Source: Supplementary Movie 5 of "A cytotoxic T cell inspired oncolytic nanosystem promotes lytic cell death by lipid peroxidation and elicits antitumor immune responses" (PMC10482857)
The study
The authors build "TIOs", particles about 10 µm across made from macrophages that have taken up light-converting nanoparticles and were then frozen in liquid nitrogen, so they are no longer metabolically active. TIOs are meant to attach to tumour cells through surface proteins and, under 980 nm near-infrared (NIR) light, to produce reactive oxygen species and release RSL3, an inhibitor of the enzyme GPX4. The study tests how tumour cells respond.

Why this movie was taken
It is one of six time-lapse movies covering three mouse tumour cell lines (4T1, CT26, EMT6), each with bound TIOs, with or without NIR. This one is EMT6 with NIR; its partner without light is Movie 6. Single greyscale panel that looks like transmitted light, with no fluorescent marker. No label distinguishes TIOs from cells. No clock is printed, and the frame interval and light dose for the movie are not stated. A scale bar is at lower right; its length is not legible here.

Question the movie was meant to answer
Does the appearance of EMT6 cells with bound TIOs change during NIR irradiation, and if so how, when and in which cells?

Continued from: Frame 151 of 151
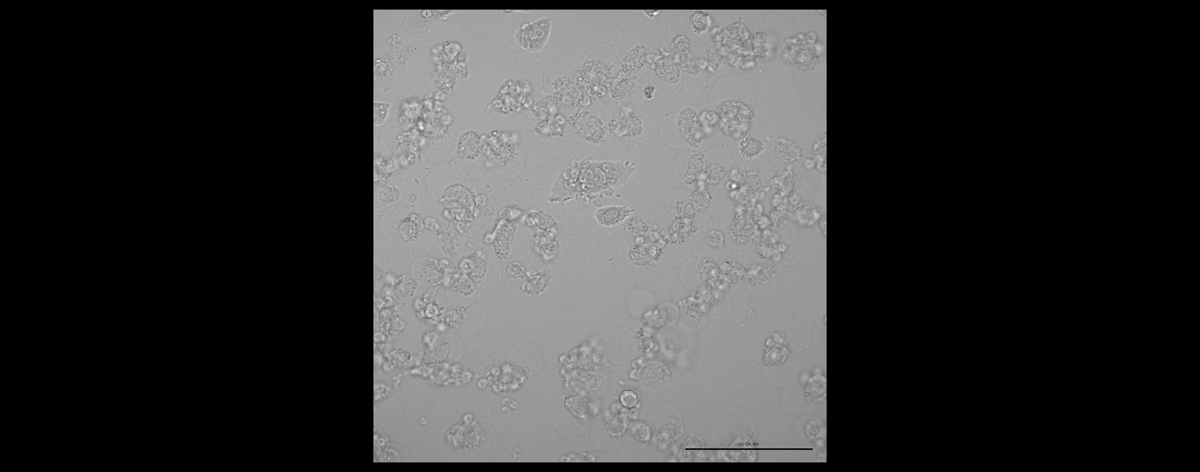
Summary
EMT6 cells survive by keeping the plasma membrane sealed and the actin cortex attached to it. TIOs should threaten this with light-driven oxidants and with RSL3, which blocks GPX4's repair of lipid peroxides. Over frames 1–8, cells only cycled their edges, withdrawing and re-extending thin sheets. By frame 26, contraction was sustained in many cells, whose margins became beaded, probably as cortical tension overcame adhesion. A loosely attached sphere ballooned first, at frames 34–41; attached cells followed from frames 46–57. Failure then ran through the right of the central row (59–62), the long left spindle (65–67), the upper cluster (75–98) and most remaining cells by 104. Typically a thin-walled balloon rose and the cell faded to a granular remnant, as expected if water enters and cytoplasm leaks out. The lower-middle oval cell contracted and blebbed at 113–123, but lysed by 142–151. At frame 151 the large middle cell, the spindle below it and the tapered top cell still held sharp outlines, and a round beaded cell at the right was still moving.

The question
Yes: EMT6 appearance changes profoundly, from spread cells to beaded, then ballooned and faded ones. Frames 1, 26, 60, 104 and 151 show the sequence; most cells are affected by 104, in staggered order, and a few persist. Frame-to-frame change within cell areas falls by about 70% from start to end. In Movie 6, without NIR, it falls by only about 20%; cells keep remodelling their edges and no thin-walled balloon is seen, although some are beaded and one loose sphere fades. Light therefore probably triggers the ballooning, but beading alone is not specific to it. Each condition is one field, and Movie 6 has more TIOs and fewer spread cells, so the match is imperfect. "When" is known only in frame numbers. A role for TIOs requires cells lit without them. Most probable TIOs that could be measured are about 10–12 µm across, as expected, though some could be vesicles. Rough counts of them did not predict when cells stopped moving (rank correlation −0.12, p = 0.34, 63 positions). Ballooning fits ferroptosis but does not identify it.

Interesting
The large middle cell carries many probable TIOs yet keeps remodelling its edge to frame 151. It may have stronger antioxidant defence, such as FSP1 or more glutathione, or simply more volume to buffer damage. Its survival to the end is clear; the cause is a guess. Imaging a lipid-peroxidation dye, then staining the same cells for FSP1 and GPX4, would test this.

Upper-cluster cells failed roughly from right to left (75–84), the last few almost together. Ferroptosis can pass through touching membranes (PMC11947162) or as oxidant waves (PMC11639682), but across the whole field the time at which movement stopped showed no right-to-left trend (p = 0.40). Similar doses or chance could explain the local order; my confidence in spread is low. Compare death order with shuffled times across repeats, and light only one end of a cluster.

Thin round outlines persist around granular remnants to frame 151, and some kept expanding after contrast fell. The membrane may leak through small pores rather than tear at once; in RSL3-treated cells, nanometre pores form and osmoprotectants delay death (PMC8167089). The outlines are clear, the mechanism only moderately likely here. Add dextrans of several sizes with a calcium reporter, and test whether osmoprotectants delay ballooning.

